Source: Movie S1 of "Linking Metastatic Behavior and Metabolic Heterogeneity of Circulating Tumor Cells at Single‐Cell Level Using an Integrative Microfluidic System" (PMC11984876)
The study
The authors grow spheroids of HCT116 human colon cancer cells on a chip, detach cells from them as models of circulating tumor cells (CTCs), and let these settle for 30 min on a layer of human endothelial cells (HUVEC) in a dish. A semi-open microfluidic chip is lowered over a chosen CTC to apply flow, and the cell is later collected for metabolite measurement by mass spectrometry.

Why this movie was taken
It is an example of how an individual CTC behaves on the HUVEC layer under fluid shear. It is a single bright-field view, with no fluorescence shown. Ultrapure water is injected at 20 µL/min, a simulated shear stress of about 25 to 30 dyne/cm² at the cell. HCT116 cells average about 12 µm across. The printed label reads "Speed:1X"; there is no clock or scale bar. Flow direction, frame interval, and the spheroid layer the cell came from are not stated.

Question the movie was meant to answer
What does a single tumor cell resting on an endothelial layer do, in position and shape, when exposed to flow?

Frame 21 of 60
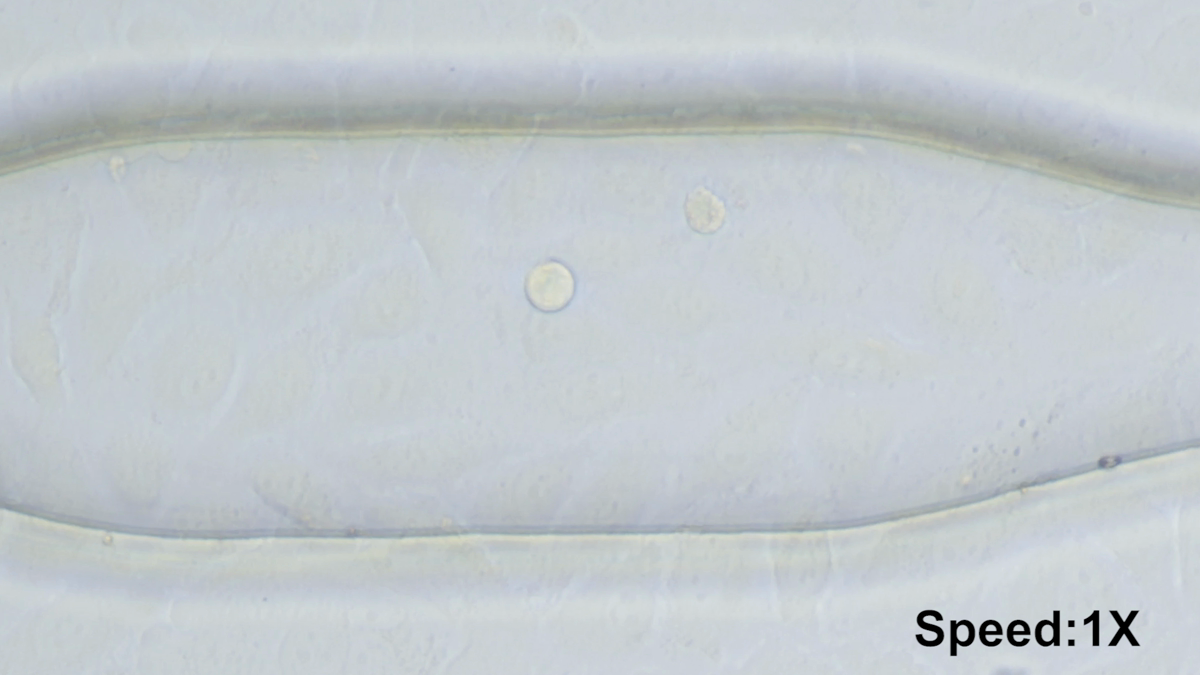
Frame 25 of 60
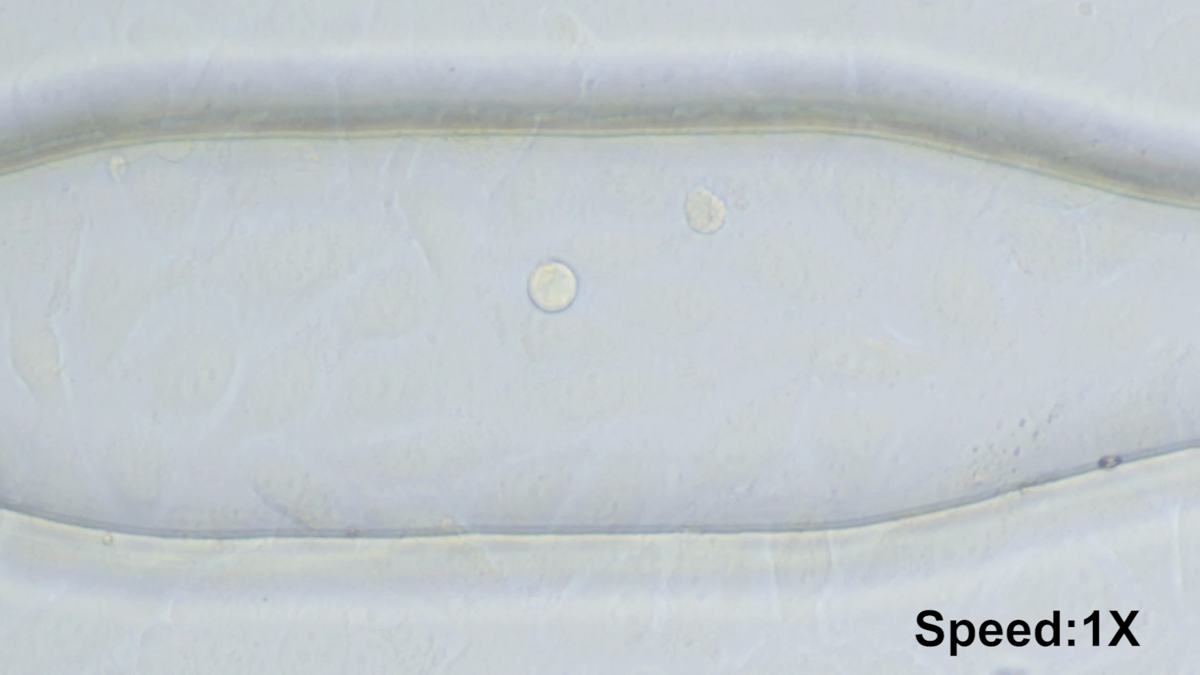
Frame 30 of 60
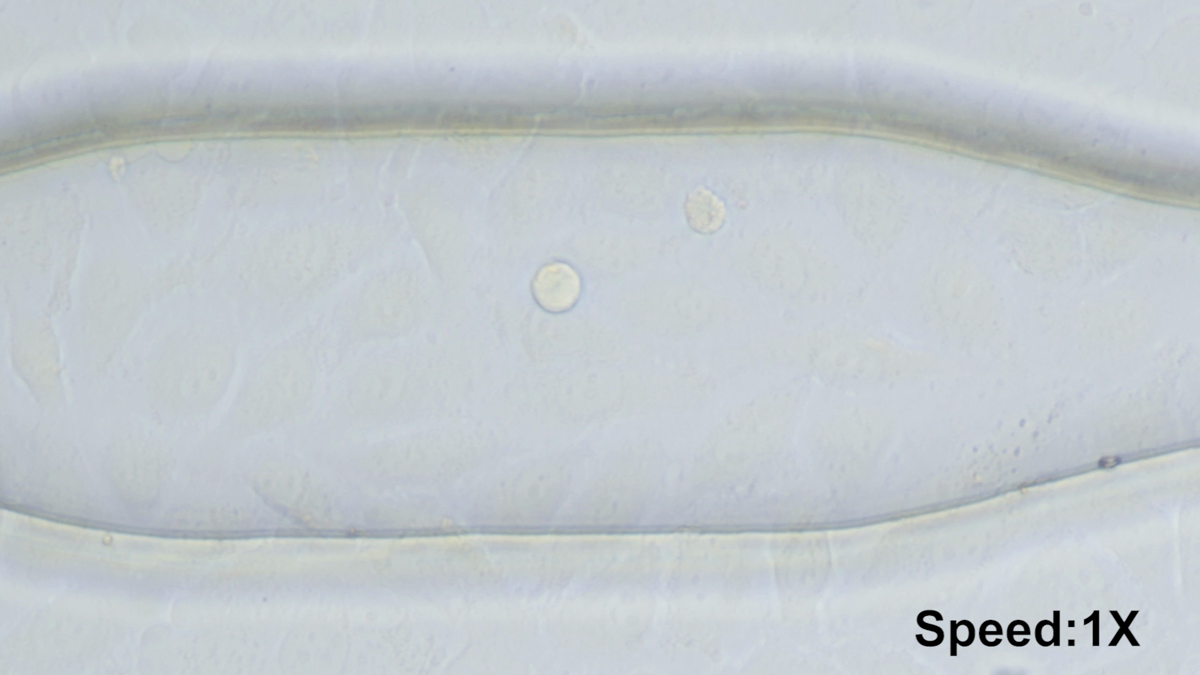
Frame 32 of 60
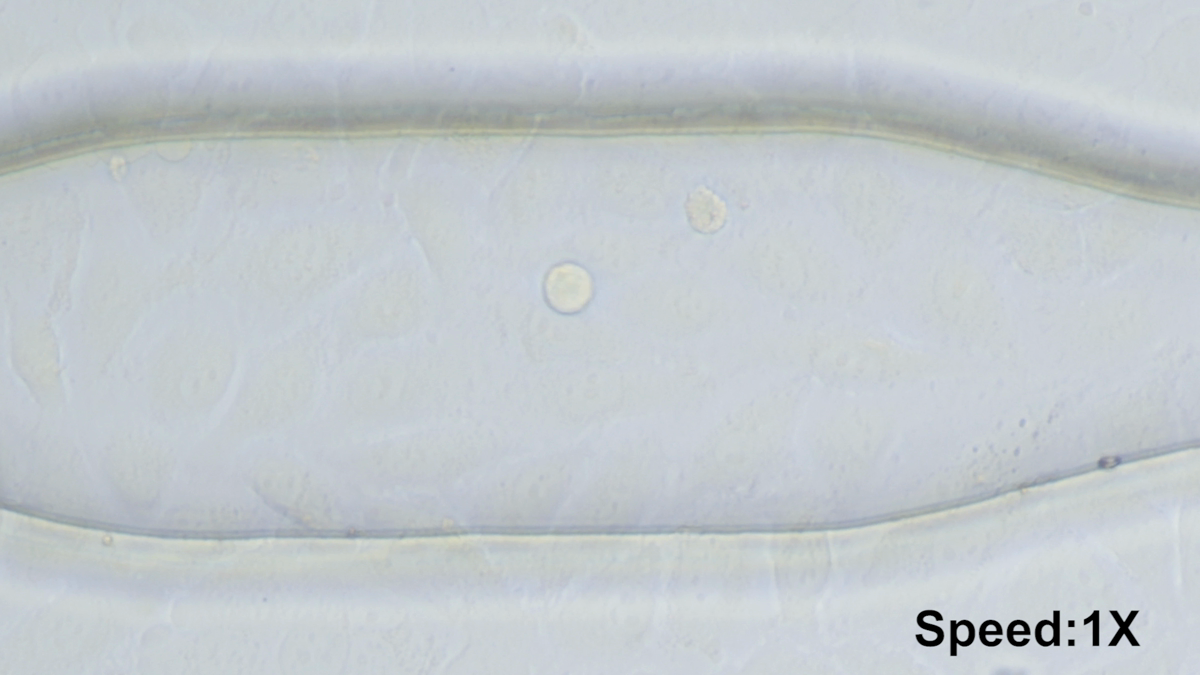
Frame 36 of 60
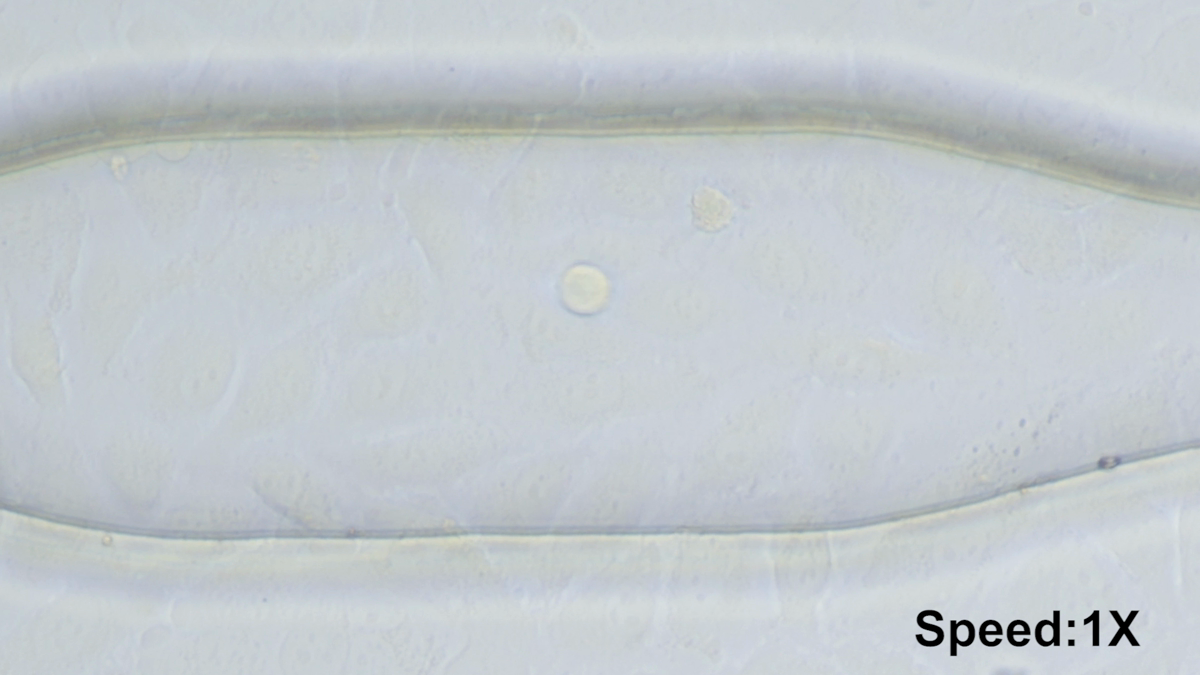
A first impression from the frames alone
Displacement comes well before visible swelling, so shear and water stress may reach the cell at separate times. Seen: the cell creeps from the first images and breaks into larger steps at frames 31 to 32, while its width stays within about 2 to 3% of the start until about frame 41. Most of the roughly 7% widening appears between frames 43 and 45, shortly before it is lost. Established: in a narrow chamber the flow, and so the drag, builds almost at once, while exchange of solute lags because of dead volume and slow fluid near the wall; a cell in water swells within seconds. Inference: residual medium may drive the early rolling, with dilute fluid reaching the cell only near the end. The early part would then be a fairly clean shear test and the late part a combined shear and osmotic test, a split the single label of 'ultrapure water at 20 µL/min' hides. The final release would fall in the osmotic phase.

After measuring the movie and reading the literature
Tumor cell moves just before it visibly widens
In two of five movies a tumor cell pushed by a stream of pure water begins to shift a fraction of a second before it visibly widens, and a faint optical ripple hints, without proof, that the water arrives as the larger movement starts rather than near the end.

What cannot be tested comes first. There is no tracer, no isotonic control and no pump-on time in these files, so the arrival of water and the cause of widening are inferred.

The Movie 1 cell does move before it visibly widens. With duplicate frames removed, it creeps 3.4 px from frame 21 to 28, steps at frame 30, takes a large step at 32, and has travelled 79 px by 45. Its size is constant within about 1% until frame 31. Afterwards the answer depends on the edge. Across the flow, where motion blur matters least, the dark ring rises from 51.9 px to 53.1 at frame 36, 53.9 at 41 and 55.7 at 45. The steepest edge stays flat until 40 and then jumps, which favours the reader's late onset, and the yellow disc grows only about 1%. Some of the widening is therefore blur or focus.

A faint pattern, dark along the lumen centre and bright along both walls, rises by frame 32, peaks at 34-36 at about 1 grey level against 0.1 before, and is essentially gone by 45. It may be light bent at a passing boundary between medium and water; chip deflection is not excluded. If it is water, exchange begins with the first large step, not near the end, and only the first 9% of travel precedes it.

Movie 4 is the one repeat: movement from frame 34, transient peaking at 39, radius flat to 34 and then climbing slowly. Its transient is uneven, and a neighbouring cell was leaving at the same time. So the order holds in 2 of 2 timeable movies out of 5. Movies 2 and 5 start too late for onset, and Movie 3 was not measured for it and showed no matching band. The Movie 5 cell widens 1.42-fold at half the flow with a near-round outline, which fits osmotic swelling better than flattening. Against a purely osmotic reading, Movie 1 widens about twice as fast as Movie 2.

The paper states ultrapure water and calls enlargement in other movies deformation. Its Figure 3F(d) shows this cell almost still for 1.16 s and lost at 2.95 s, which sits poorly with 'nearly uniform rolling'. Figure S11 could not be displayed. The nearest paper opened, PMC10579240, already shows prompt hypotonic swelling with falling traction.

Verdict: the order is real in two cells and lasts tenths of a second. A late, separate water phase is not supported but not excluded. Dye in the water and isotonic buffer at the same flow would decide it.

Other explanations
1) First reader's version: residual medium drives rolling, dilute fluid arrives only near the end (f43-46). For: steepest edge is flat to f40; largest across-flow step is f43-45. Against: transient, if fluid, peaks f34-36 and is over by f45; across-flow dark ring rises from about f32-36. Untested by any tracer. Likelihood 0.13.
2) Focus or motion blur explains most Movie 1 widening (cell lifting as it rolls). For: ring depth falls, yellow disc only +1%, abrupt edge jump, faster than Movie 2, whole-field shift from f30. Against: across-flow diameter also rises; growth elsewhere is progressive. 0.25 as main cause; very likely as contributor.
3) Shear-driven deformation or flattening, the paper's reading of enlargement in other movies. For: shear and water were never separated. Against: Movie 5 grows 1.42x in diameter at half the flow with a near-round outline. 0.12.
Separate question, origin of the transient: elastic deflection of the chip at pump start rather than fluid exchange. For: coincides with a whole-field shift also seen under the walls. Against: it decays while that shift persists. About 0.35.

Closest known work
Nearest opened, PMC10579240: hypotonic shock makes adherent cells swell at once, over tens of seconds, while traction falls, possibly with partial detachment. Same principle; no flow assay. Left as new: only the order of movement and widening in this assay (2 cells) and the possible label-free timing of water arrival.
PMC11984876 (source, opened): same movie; size increase elsewhere read as mechanical; shear and water not separated.
Opening of abstract only: PMC2865972, deionised water mixed with blood on chip for about 10 s to lyse cells, no adhesion assay; PMC3161049, COS-7 water permeability from swell/shrink curves; PMC13115945, tumor cell rolling on endothelium under defined shear, no osmotic step mentioned.

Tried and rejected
First fit started at wrong coordinates, discarded; second lost the cell after f36; final tracker re-finds the cell each frame. Endothelial sharpness changed little (0.92 to 0.96), uninformative. Projection on the late-minus-early pattern jumps at f30 inside and outside the lumen: focus, chip shift or codec refresh, not fluid alone; static text pixels also change at f30, so the small f30 transient value (0.24) is not relied on; 0.77 at f32 is. The second, fixed round cell was considered as a swelling sensor, but the crop cut through it: no claim. Movies 2 and 5 show early wall-band changes, but of opposite sign at the upper lumen edge relative to each other's first frame, and mixed with focus change: not counted. Movie 3's row profile showed no band like Movie 1's: counted against generality, though it may start after pump-on.

